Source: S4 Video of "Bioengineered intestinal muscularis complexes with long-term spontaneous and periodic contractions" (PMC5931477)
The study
The authors isolate cells from the smooth muscle layers of the mouse small intestine (a mixed preparation that can include smooth muscle cells, neurons, glia and interstitial cells of Cajal) and grow them in a serum-free "muscularis medium" they developed, comparing it with traditional serum medium. They use video microscopy to assess how the cultures behave.

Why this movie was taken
To examine cells that had been passaged. Mouse cells (isolated from 3 to 7-day-old pups) were first cultured in serum medium for 4 days, then detached with enzyme, replated and cultured for 14 days; the passaged cells were kept in muscularis medium. No drug or stimulus is mentioned. Single panel, greyscale; it appears to be phase contrast, which the paper used for cells without GFP, so there is no fluorescent marker. Magnification 40x (field about 3.7 square mm according to the methods); no scale bar or clock in the frames shown. Played in real time, filmed at room temperature (22 to 25°C). Black side borders are not part of the image.

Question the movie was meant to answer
Do passaged cells in this medium show any movement, and if so, where and with what timing?

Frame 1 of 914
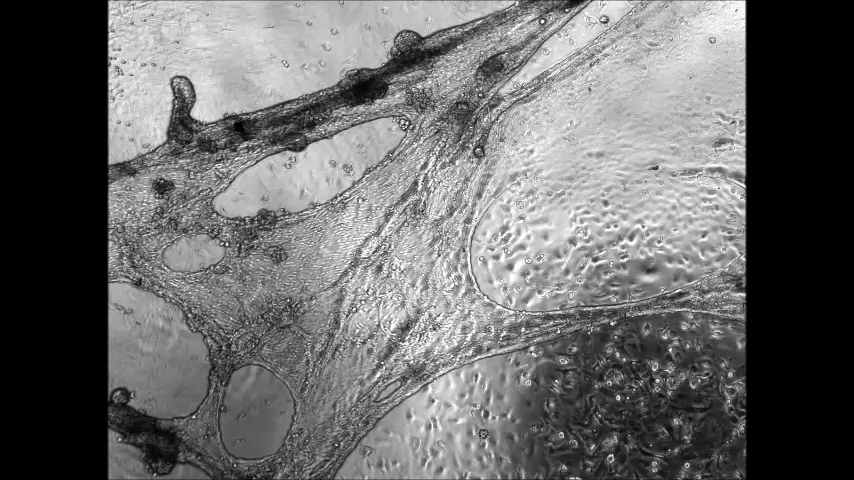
These passaged muscularis cells have rebuilt themselves into a connected tissue, probably mostly smooth muscle, with sheets of aligned, elongated cells joined to thick multilayered cables. The sheets are interrupted by cell-poor openings with smooth, curved rims, the shape expected when cells pull on one another and tension gathers along a free edge. Dense knots sit on the cables, and one stubby outgrowth projects from the upper one; they could be piled-up muscle, neuron-glia clusters or debris, since phase contrast cannot identify cell types. Flatter, scattered cells occupy the ground beyond the sheets.

In the intact gut, interstitial cells of Cajal generate slow waves through calcium release and calcium-activated chloride channels. The depolarisation passes through gap junctions into smooth muscle, opens L-type calcium channels and drives myosin to shorten the cells, while enteric neurons adjust the response. Serum culture and passaging tend to push smooth muscle toward a proliferative, less contractile state, so the test is whether these cells contract in muscularis medium without a stimulus, and whether separate regions share one rhythm. Room temperature would probably slow any such rhythm.

The architecture suggests resting tension, but a single frame cannot show whether the tissue is contracting or relaxed.

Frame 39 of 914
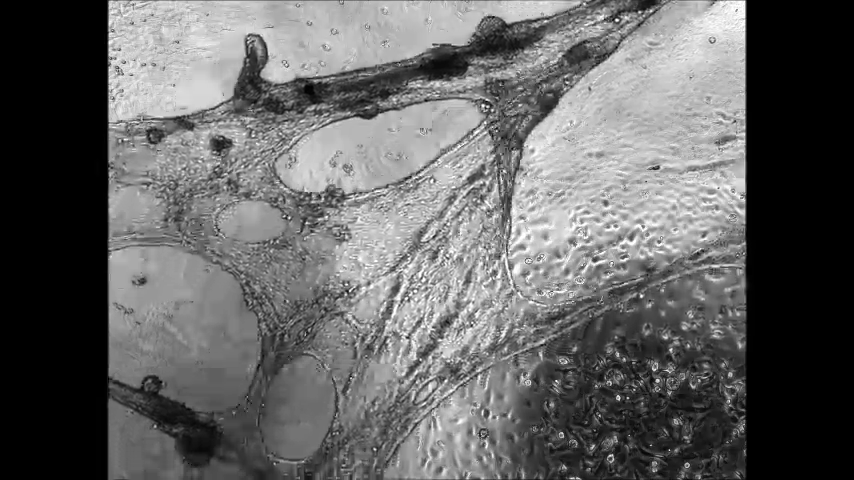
The passaged tissue contracts without any stimulus given, so at least some of its muscle is still contractile. Until about frame 19 the lower tissue and round opening sink while the cable only drifts slightly right, so the movie probably opens on the end of a pull from below. The upper cable, its knots and the sheet around the openings are then hauled up and toward the upper-right cable, fastest near frame 23 and slowing by 39. Flat cells on the ground beyond stay put, which excludes stage drift and suggests the network is suspended or loosely attached.

In a real-time movie this pull fits myosin-driven shortening, not migration. Displacement grows toward the upper-right junction, yet the cable and the tissue joining it to the junction keep their lengths within about 5%, while the junction's cells are drawn into a dark, narrow cord and a side strand folds in. These parts are therefore mostly towed, and the muscle that shortens probably lies beyond the upper-right margin.

Calcium entry spreading through gap-junction-coupled muscle is the likely trigger; pacemaker cells or neurons cannot be identified here. Frame 1 was already under load, so it does not show the relaxed state.

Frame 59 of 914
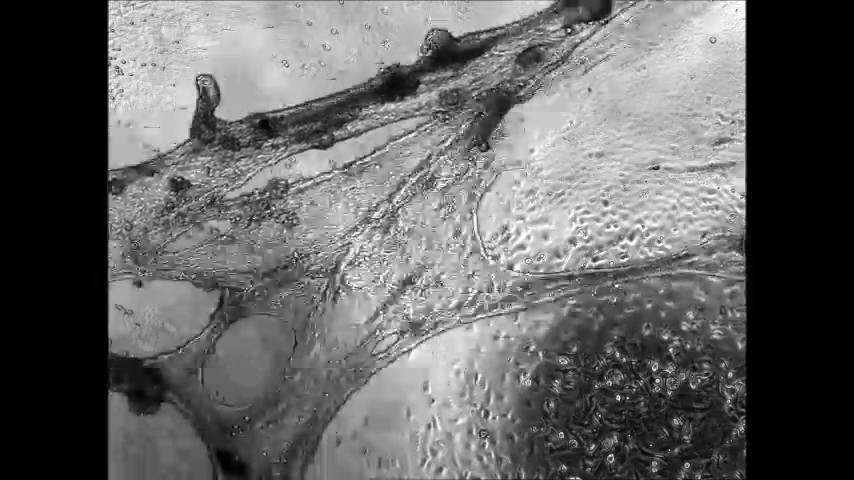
A second, stronger contraction now pulls the network the opposite way, gathering it toward a site at or just beyond its left margin. The upper cable and its knots slide left and down while the lower knots and the round opening move left and up. Relaxation of the first pull could help return the upper cable, but it cannot explain tissue converging from both sides, so muscle is probably shortening actively on the left.

The lower tissue starts first, by about frame 46. The upper cable follows and is still accelerating at frame 59. The sheet is squeezed between them: the elongated opening narrows to a slit, the small oval one almost closes, and the strand below the upper-right junction folds into a clump. Flat cells beyond the sheet again stay still.

At least two regions therefore seem able to pull at different times. Excitation might have spread from one to the other through gap junctions, or each might have its own pacemaker; only repeated cycles can separate these.

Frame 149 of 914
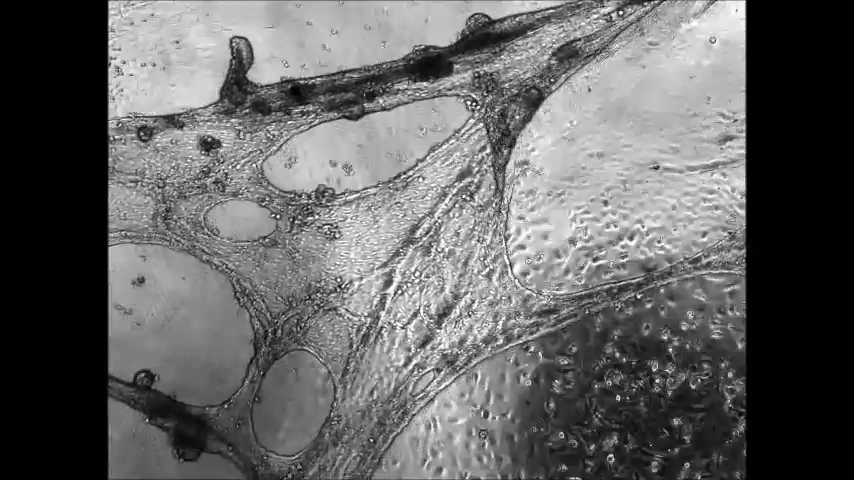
The left-sided contraction peaks around frame 74, with the sheet between the elongated and round openings shortened by about a third. The tissue then lengthens, is drawn down, and is pulled to the upper right again. From frame 74 to 104 the lower knots and round opening sink back, the slit reopens broadly and the small opening becomes oval again. Smooth muscle normally relaxes as pumps clear calcium and phosphatase switches myosin off; stretched cables and matrix probably supply the recoil. The descent does not stop there: it runs on until about frame 121, below the low point of frame 19, and the cable sinks with it. Recoil might overshoot the frame 1 level, which was not a resting state, but so fast and continuous a descent makes another pull from below likely.

As the lower tissue bottoms out, the cable is drawn rightward by frame 134 and upward by 149, while the junction narrows into a dark wedge and the elongated opening stretches toward it. This repeats the first upper-right pull, with onsets roughly 105 frames apart, and again begins as a descent ends, so the activity recurs and the muscle recovers between beats. Whether a left contraction again follows will test coupling between the two regions.

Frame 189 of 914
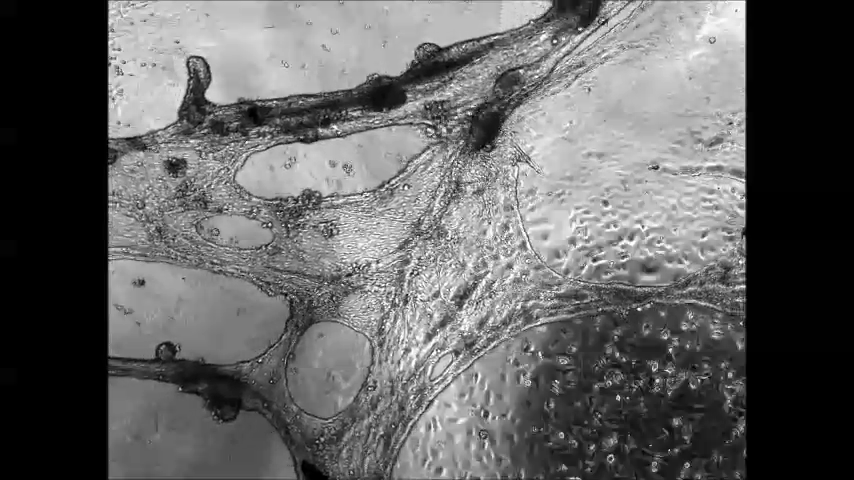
The network enters another gathering contraction, but the pull pattern has changed. The upper-right contraction crests by about frame 156 to 162, while the upper cable already slides left and the lower tissue rises. That comes roughly 105 frames after the last such movement, supporting a short fixed order: upper-right, then left.

From about frame 176 the lower knots and round opening turn rightward, whereas they went left last time. The cable drops and the lower tissue lifts fastest by frame 189, flattening the elongated and left-hand openings. The strand toward the right margin thickens and the sheet's edge shifts toward it, so muscle there or beyond is probably shortening too. Dark tissue is drawn into view at the upper right and below, suggesting those parts are being towed. Flat ground cells stay still.

Several sites therefore seem able to contract, probably through partial electrical coupling or separate pacemakers. Stretch from neighbouring contractions could also trigger some of them.

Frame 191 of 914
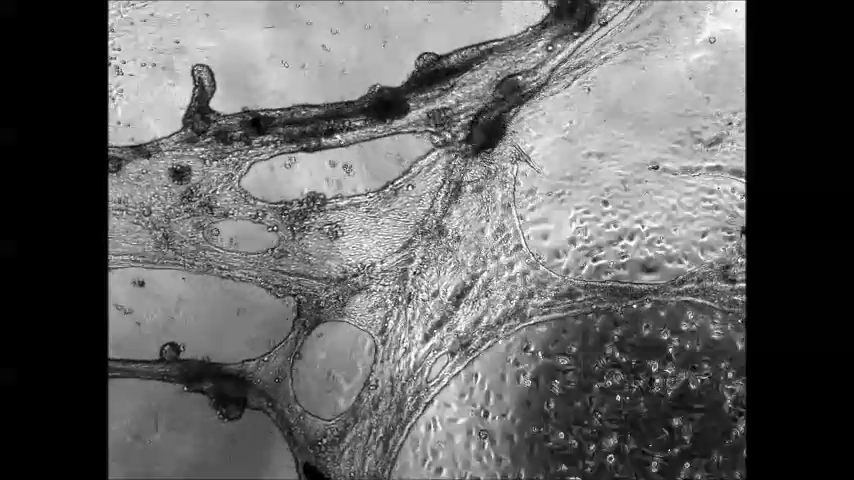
The contraction is still gathering force across just two frames, and the tissue now converges on the central sheet. The upper cable and its outgrowth swing down and slightly right, the tissue around the left-hand openings and lower knots moves right, and the strand at the right margin rises slightly and edges inward. Because tissue closes in from several sides, muscle within the sheet is probably shortening. That weakens my earlier suggestion that the rightward pull came mainly from the right strand or beyond.

The cable drops more than the lower rim of the elongated opening, so that opening flattens. The left-hand opening flattens too, while the lower knots have nearly stopped rising. Material on the ground beneath the elongated opening stays still as the rims slide past it, so the network moves over its substrate.

Such quick, joint motion suggests excitation already shared across much of the sheet, probably through gap junctions, although passive towing must account for part of it.

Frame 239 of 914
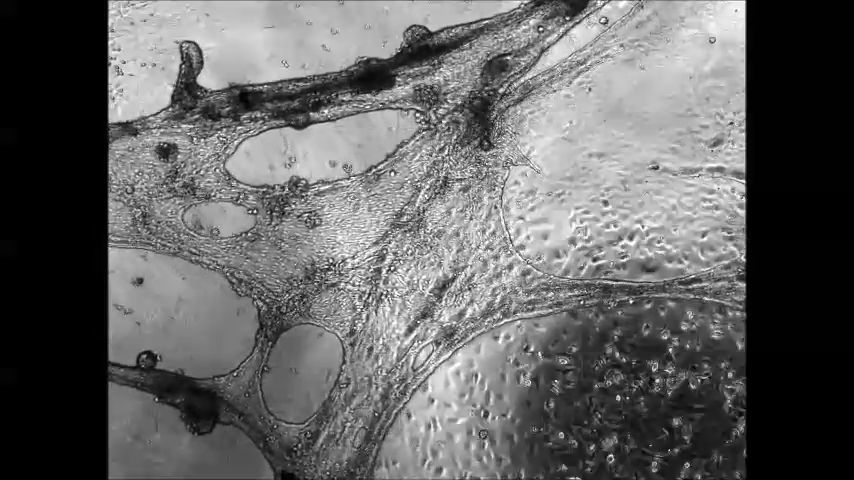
The gathered sheet passes its contraction peak and re-expands. Movement almost stalls around frames 199 to 207, then reverses by about frame 215. The upper cable rises to the left while the lower knots and round opening go left and down, so tissue that had converged now spreads. The elongated and left-hand openings deepen, and the dark wedge at the upper-right junction thins as its crowded cells unfold. Muscle in the central sheet is probably letting go as calcium falls, allowing stretched cables and matrix to recoil.

Recoil may not be the whole story. The motion quickens through frame 239, and even the sheet's right rim is drawn leftward, so muscle beyond the left margin may be pulling too. Flat ground cells remain still.

Another upper-right pull was due near frame 225 if the 105-frame interval held. The cable does rise then, but leftward, without the junction bunching, so that fixed upper-right-then-left order is not clearly repeated.

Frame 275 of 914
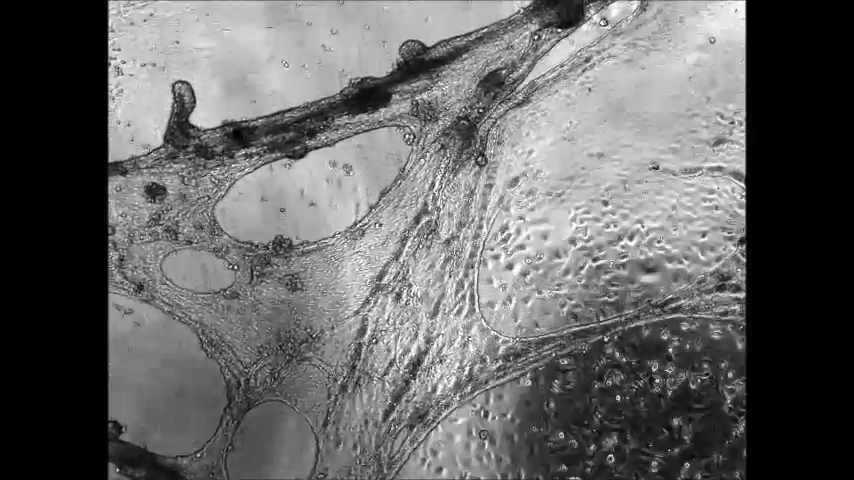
A new pull from below takes over from the leftward one, so force has changed direction within a few dozen frames. The network keeps drifting left until about frame 257, even its right rim, supporting muscle shortening beyond the left margin. It then swings downward, fastest around frames 263 to 269 and only slightly slower by 275. The round opening and lower knots are carried partly out of view, and the upper cable and its outgrowth follow by a smaller distance.

That difference stretches the tissue between them. The elongated opening deepens, the junction wedge draws out, and the sheet's cells line up in strands toward the lower edge. The small oval opening keeps nearly the same shape, so its surroundings are probably being towed. The right strand swings down while flat ground cells stay put.

The likely source is active muscle at or below the lower margin; recoil may contribute, but the late acceleration favours a fresh contraction. It resembles the descents that ended near frames 19 and 121, so a lower contractile site probably recurs, this time reaching full speed about 165 frames after the previous descent did. That weakens the idea of one simple two-region sequence.

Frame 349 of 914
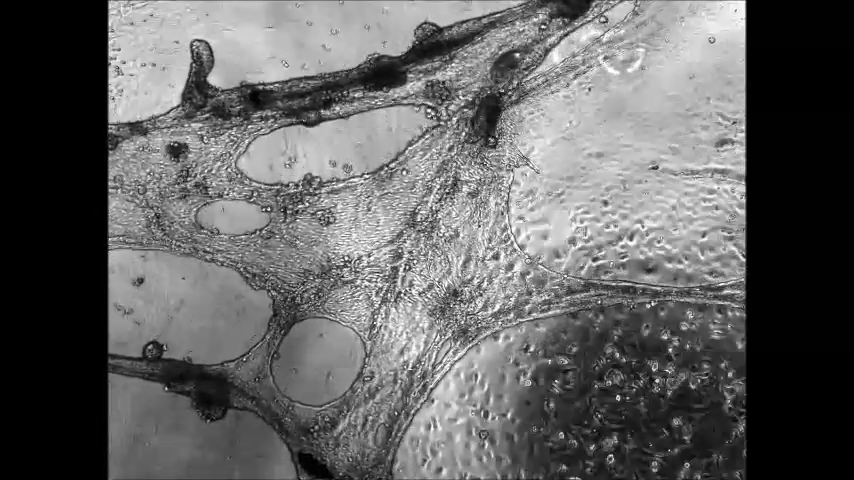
The lower pull crests around frame 287 and gives way to a contraction gathered in the central sheet. The lower knots and round opening rise fastest between frames 300 and 324, well ahead of the upper cable, so the sheet between them shortens and the elongated opening flattens. Recoil would help the return, but the tissue between the small oval opening and the junction falls to about three quarters of its frame 1 length, the junction bunches into a dark clump and a crease forms in the central sheet, favouring active shortening within view. The right strand rises too, probably under tow, while flat ground cells stay still.

Movement nearly stalls from frame 324 to 337. The lower tissue then sinks while the cable rises, and the round opening, squeezed narrow earlier, rounds out. The sheet is therefore lengthening in both directions, as expected if its muscle is relaxing, though the junction is still partly bunched.

This closely repeats the gathering of frames 191 to 207, about 120 frames earlier. It is not another sharp upper-right pull: the cable drifts right slowly and only about a third as far as in the first two. That region has therefore missed its 105-frame rhythm. Several weakly coupled pacemaker sites could produce such irregular timing.

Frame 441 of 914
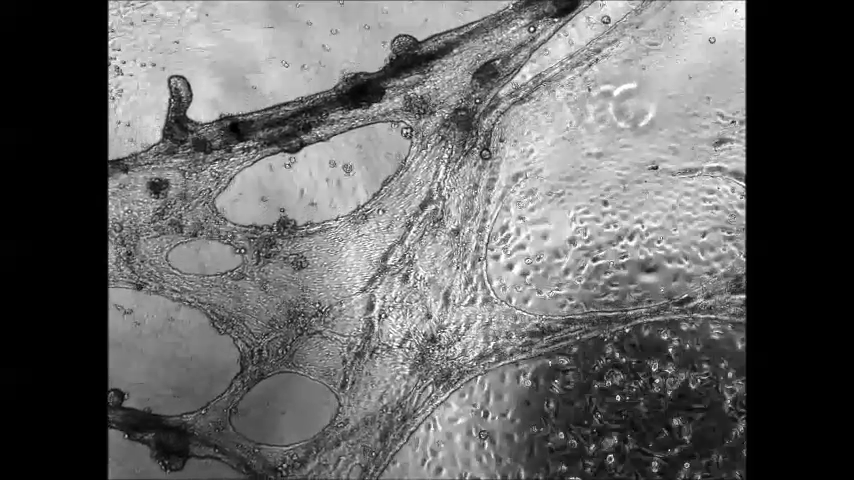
Another pull from below stretches the network, then after a pause the tissue slips down and sideways. The lower knots and round opening drop quickly by frame 364 and further by 380, partly leaving view, while the upper cable follows later and about a third as far. The round opening is drawn into a tall oval and the elongated one deepens, so muscle at or below the lower margin is probably shortening.

The junction's dark clump loosens as the lower tissue partly recovers, and movement nearly halts by about frame 421. By 441 the cable has slipped down and slightly left, at only about a quarter of the first left pull's speed. Lower-left tissue moves left while the sheet beside the round opening edges right, so that opening widens and both openings to its left flatten. Upward recoil would not stretch tissue sideways, so some muscle is probably active, but weakly, and its position is unclear.

The last two lower pulls reach full speed about 95 frames apart, against about 165 before, and neither has been followed by a sharp upper-right pull. Flat ground cells stay still.

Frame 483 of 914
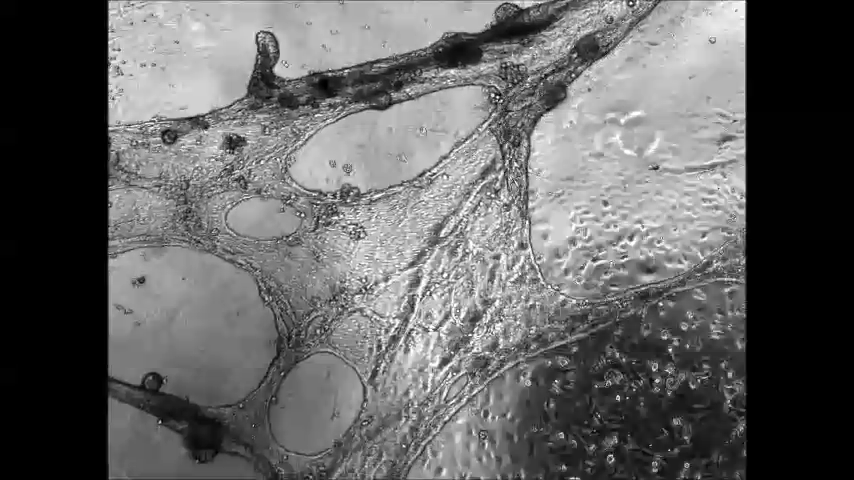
A downward pull follows the slow sideways slip, then the network is hauled strongly to the upper right. The round opening and lower knots drop until about frame 461, slightly further than the cable, so the round opening loses its sideways stretch and the elongated one deepens. Recoil may help, but this third pull since frame 257 reaches full speed roughly 90 frames after the second, which fits that region's recent interval.

Movement almost stalls until frame 462. The cable then swings rightward and upward, fastest before frame 475 and slowing by 483. The junction's cells are drawn into a dark, narrow cord and the side strand closes against the cable. The junction travels as far as the cable without the distance between them shrinking much, so the active muscle probably lies beyond the upper-right margin and the cord is largely towed. The lower tissue rises later, probably also under tow, and left-hand tissue is dragged into view. Flat ground cells stay still.

This is the first sharp upper-right pull since frame 121, about 340 frames earlier, so that region has missed beats. All three began within a few frames of the lower tissue reaching its lowest point, near frames 19, 121 and 461, but low points near 289 and 383 brought none. Stretch triggering, release of the opposing pull or partial coupling remain possible but unproven.

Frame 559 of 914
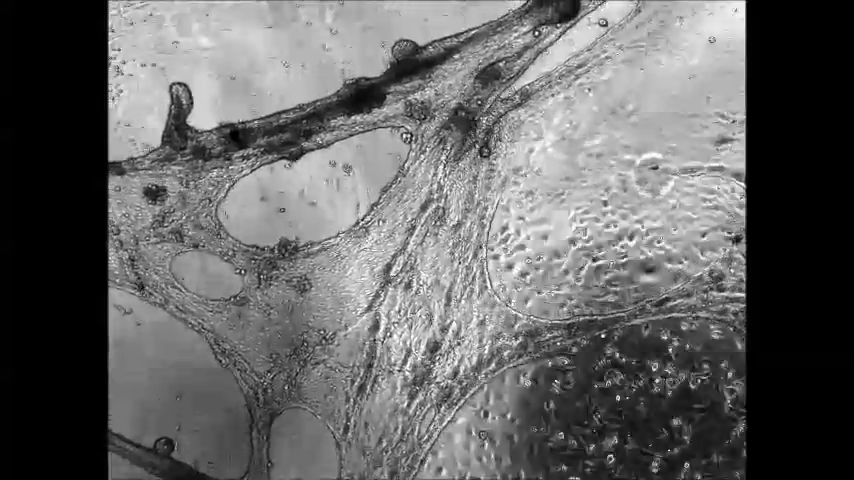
The upper-right pull holds while the cable changes direction; then a leftward return and a fourth pull from below since frame 257 follow in turn. The cable barely moves until frame 496 and is sliding left by 508, with the junction still a dark, narrow cord. The slide is fastest to 521 and slows by 534, leaving the cable close to its frame 1 position along that line. Recoil could account for much of it, but active muscle beyond the left margin is also possible. The junction cells then spread, and the side strand parts from the cable, opening a gap between them.

The round opening stays almost level through 534, then drops partly out of view as its neighbouring knots leave. The cable follows downward and the sheet's cells draw into strands toward the lower edge, favouring active shortening below.

These four lower pulls reached full speed near frames 265, 359, 447 and 549, about 90 to 100 frames apart. That favours a fairly regular pacemaker there, muscle or interstitial cells of Cajal, although the one before came about 165 frames earlier. The upper-right and left pulls lack that regularity, so coupling seems weak. Flat ground cells stay still.

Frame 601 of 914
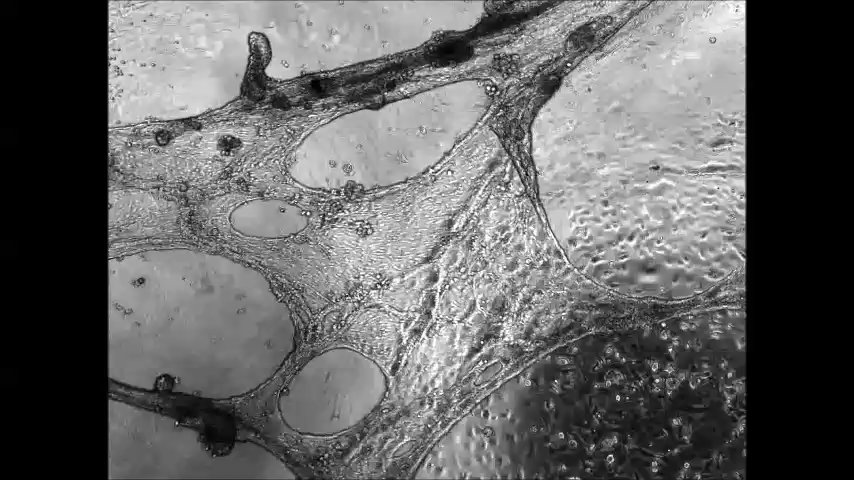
The network is hauled to the upper right again as the lower pull ends. The lower tissue is still sinking slightly until about frame 566. The cable then jumps rightward by 573 and upward by 580, and slows by 587. The junction cells are drawn into a dark, narrow cord running down the sheet's right rim, and the side strand closes against the cable. The cable and the tissue joining it to the junction do not shorten, so the active muscle probably lies beyond the upper-right margin, as before. Left-hand tissue and the dark knot on the lower strand are dragged into view.

The lower tissue rises more steadily, and is still rising at frame 601 when the cable has stalled and begun to slip left. The round opening relaxes from tall to nearly circular, consistent with release of the lower pull plus tow, while the small oval flattens.

This upper-right pull starts about 105 frames after the last, matching the first interval. Four of the six low points of the lower tissue have now been followed within a few frames by a sharp upper-right pull, so coupling looks likelier than I judged: excitation, stretch or release of the opposing pull may trigger it, but sometimes fail. Flat ground cells stay still.

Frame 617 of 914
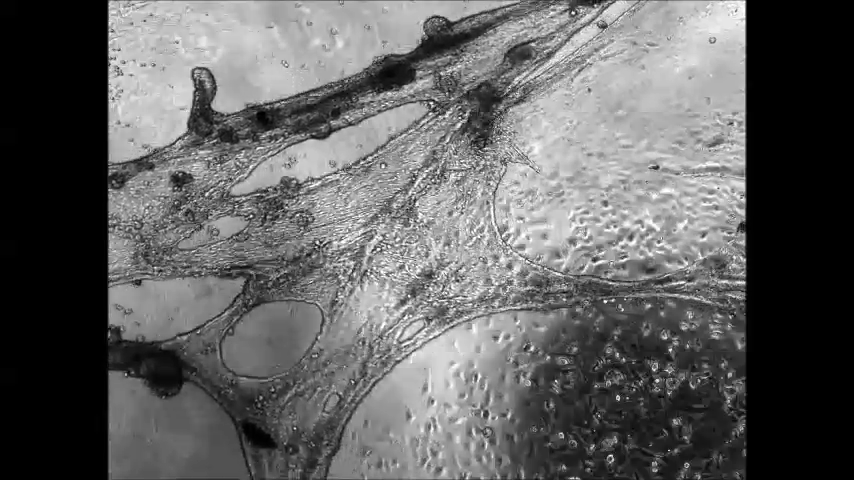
A left-sided contraction now takes over from the upper-right one. The cable slides left and down while the round opening and lower knots move left and up, fastest around frames 609 to 612 and slowing by 617. Tissue converging from above and below repeats the first left pull and is more than recoil. The elongated and left-hand openings flatten, and a dense crease forms above the left-hand one, so sheet muscle is probably shortening there too.

The junction's cord spreads as its cells unfold, and a gap opens beside the side strand. That muscle is probably relaxing as it is stretched. A dark knot is towed into view from below, while flat ground cells stay still.

The left pull starts about 30 frames after the upper-right one, close to the first cycle's delay. I discounted that order too strongly at frame 239: it looks like a recurring but unreliable sequence, consistent with partial gap-junction coupling or stretch triggering.

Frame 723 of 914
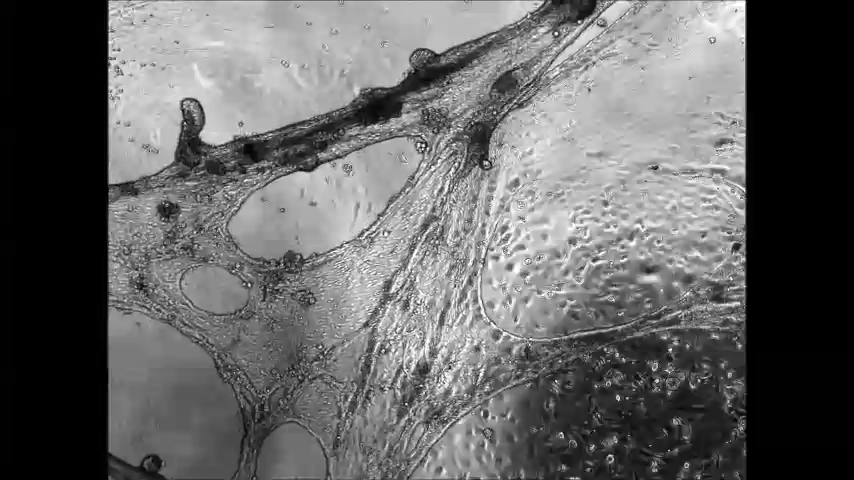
The network recovers from the left contraction, is pulled to the upper right and back left, then begins a strong new pull from below. After the lower tissue crests near frame 621, the lower knots and round opening sink until about 661 while, from about 635, the cable barely moves. The round opening turns tall and the shortened sheet regains length. Because the lower tissue stops well above its low points in earlier lower pulls, this is probably relaxation and recoil, with at most a weak pull from below. The cable then moves right and up, and the junction is drawn into a dark, narrow cord by 688. The sheet's right rim swings right and down, so muscle on the right may be pulling too.

By 705 the network slides left and the lower tissue drops. By 723 the round opening is mostly out of view, the sheet's cells are drawn into strands, and even the cable and right strand have dropped, which favours active shortening below over simple relaxation. Flat ground cells stay still.

This lower pull reaches full speed about 160 frames after the last clear one, so that region is less regular than I thought. The upper-right pull came about 95 frames after its predecessor and again began as the lower tissue stopped sinking. That keeps partial coupling plausible, although gap junctions and stretch still cannot be separated.

